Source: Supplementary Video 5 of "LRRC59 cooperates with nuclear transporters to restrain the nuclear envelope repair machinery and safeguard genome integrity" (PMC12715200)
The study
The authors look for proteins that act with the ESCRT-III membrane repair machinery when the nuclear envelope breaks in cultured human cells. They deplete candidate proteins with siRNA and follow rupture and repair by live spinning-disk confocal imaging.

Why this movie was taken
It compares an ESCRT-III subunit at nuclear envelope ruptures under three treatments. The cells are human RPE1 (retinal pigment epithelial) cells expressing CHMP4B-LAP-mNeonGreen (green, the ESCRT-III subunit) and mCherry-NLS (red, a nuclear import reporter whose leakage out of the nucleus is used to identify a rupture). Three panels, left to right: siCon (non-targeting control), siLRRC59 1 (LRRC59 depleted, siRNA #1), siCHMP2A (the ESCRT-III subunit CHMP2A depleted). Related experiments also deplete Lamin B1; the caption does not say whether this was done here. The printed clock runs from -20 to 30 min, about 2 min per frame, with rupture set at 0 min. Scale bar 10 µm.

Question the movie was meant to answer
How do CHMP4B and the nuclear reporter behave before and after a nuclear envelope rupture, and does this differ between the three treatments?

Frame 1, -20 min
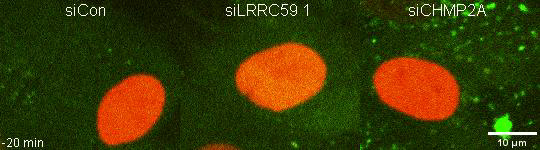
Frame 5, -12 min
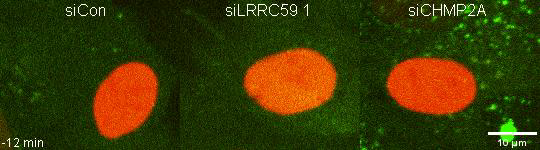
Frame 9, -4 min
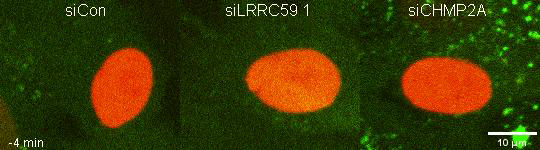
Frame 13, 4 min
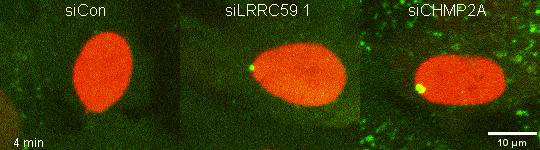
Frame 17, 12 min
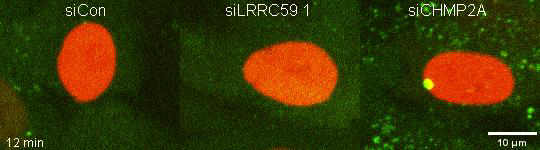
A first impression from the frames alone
All three envelopes break at the trailing pole, and the LRRC59-depleted nucleus reverses direction after rupture. Seen: before rupture the control nucleus travels away from its tapered tip, and the LRRC59-depleted and CHMP2A-depleted nuclei travel away from the end that later gains CHMP4B. Each break is therefore at the rear. After rupture the LRRC59-depleted nucleus goes back toward its repaired end without a second leak; the other two keep their general heading. Known: ruptures are often discussed at high-curvature or leading ends of squeezed nuclei. Inference: drag or a rear tether stretches the trailing lamina, and rupture may release that tether. Three selected cells could agree by chance, and stage drift may contribute, since the CHMP2A-depleted cell's aggregate moves with its nucleus.

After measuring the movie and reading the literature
Filmed nuclei often tore at their rear
In 9 to 11 of 13 filmed human cells, depending on the time window used, the nucleus tore on the side facing away from its recent image motion, but the cells are hand-picked and drift is only partly excluded, so a true rear preference is not established.

The nuclear envelope can tear spontaneously when the lamina is weak, even in a cell moving freely on glass. The first reader noted that all three nuclei here tear at the trailing end and that one then turns back. The decisive checks are missing: the ten comparison cells could not be drift-corrected, curvature was not measured, and all cells are the authors' chosen examples.

In image coordinates the first part holds for three of three cells. The nuclei move 6.1, 3.7 and 6.9 µm in the 18 min before rupture, and CHMP4B appears 137°, 175° and 179° from that motion. Only the control is secure, because its neighbour moves the other way. The CHMP2A-depleted nucleus moves with its whole field: 33 px, against 29 px for the field band and 21 px for the aggregate. The LRRC59-depleted case rests on one faint, poorly tracked landmark.

I measured ten more ruptures in Videos 3, 4, 6 and 7. With three of five time windows eight of ten are rearward, making 11 of 13 (p=0.011), but the ten independent cells alone give p=0.055. The other two windows give six and seven of ten, which is not convincing. The tendency is visible, with median angles of 126-140° in every window, but not established.

A rough cytoplasm outline shows nuclei moving toward the bulk of the cell in 10 of 12 cells. Rupture faces away from the bulk in only 8 of 12, and in only one of the three cells of this movie, so a thin-side cause remains a guess.

The reversal is real but ordinary. The LRRC59-depleted nucleus stalls about eight minutes first, a control cell in Video 6 also reverses, and most other LRRC59-depleted cells do not. Some nuclei speed up away from the tear, as a released tether would predict, and others slow or turn back. No force or cytoskeleton was imaged, so the tether idea is untested.

The source paper does not report rupture site against motion in the text searched or figures opened. Supplementary Fig. 4i shows apparently the same cells as centred crops, which hide travel, and states Lamin B1 co-depletion. Figure 7 was not opened as an image. The nearest paper, PMC8928808, already explains rupture at curved, lamin-B-poor poles. A review places ruptures in constrictions at the leading end (PMC7529418). All that might be new is the choice of the rear pole in free cells.

Verdict: a suggestive pattern, about 45% likely to be a true rear bias, testable on the authors' existing tracks. The reversal should be dropped.

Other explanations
1. Chance plus polar geometry and selection. FOR: polar ruptures are known (PMC8928808); motion along the long axis then gives rear or front near 50:50; three of three is p=0.125; window-sensitive. AGAINST: 11/13 in three of five windows. About 35%.

2. Stage drift or sheet motion. FOR: the siCHMP2A field moves with its nucleus; frame jitter in siLRRC59; other movies uncorrected. AGAINST: the siCon neighbour moves the other way; headings differ between cells. About 20% as the main cause.

3. Rear tether released by rupture (first reader). FOR: away-from-site speed rises in V4 siCon (2.3 to 8.4 px/frame), V6 siLRRC59 +LMB (2.3 to 8.1), and more weakly in V3 siCon (1.2 to 1.8) and V4 siLRRC59 (1.0 to 1.5). AGAINST: it slows in V5 siCon (2.4 to 0.95), V5 siCHMP2A (3.7 to 2.3) and V7 +LMB (2.1 to 1.7), and reverses in V5 siLRRC59 and V6 siCon -LMB; a released rear tether does not predict a return toward the site. Mixed, untested; about 7%.

4. Reversal is an LRRC59 effect. AGAINST: 1 cell here; a siCon cell reverses too and most other siLRRC59 cells do not. About 3%.

5. For the reversal alone: ordinary wandering of RPE1 nuclei. FOR: the 8 min stall and the siCon reversal. About 85% of the reversal question.

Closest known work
Nearest, opened: PMC8928808 (passages): lamin-B dilution and rupture at high-curvature nuclear poles, including 2D culture; lamin-B dilutes at the leading tip in pipettes. Same: polar sites. Differs: no front/rear comparison in free 2D motion in the passages read.

PMC7529418 (opened passages; review): Raab et al. and Denais et al. place ruptures at the leading edge in constricted migration. Same: site related to travel. Differs: opposite end, confined cells. The two original papers were not opened.

PMC8657813 (opened, keyword search, no match; abstract): BROX/ESCRT counteracts Nesprin-2G force at ruptures. Differs: no rear site.

Abstract only: PMC7195445 (emerin and nuclear front-rear polarity), PMC5527285 (actomyosin causes rupture), PMC7028370.

Left as new: only the choice of the rear pole in unconfined cells, and that is not established.

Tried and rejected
- Patch-wise registration of the dim green field gave inconsistent vectors, so no global drift correction; neighbouring nuclei and landmarks used in the main movie only.
- The siCHMP2A field-band track is unusable after 0 min (reaches the panel edge).
- Rupture-site distance to cell edge was uninformative: poor masks.
- Video 3 siCon left out of the outline analysis: neighbouring cells abut.
- Videos 1-2 (mitosis) and 8-10 (micronuclei) not opened: not main-nucleus rupture movies.
- LRRC59-specific reversal rejected.
- First-reader detail that siCon keeps its general heading only partly holds: it turns about 40°.

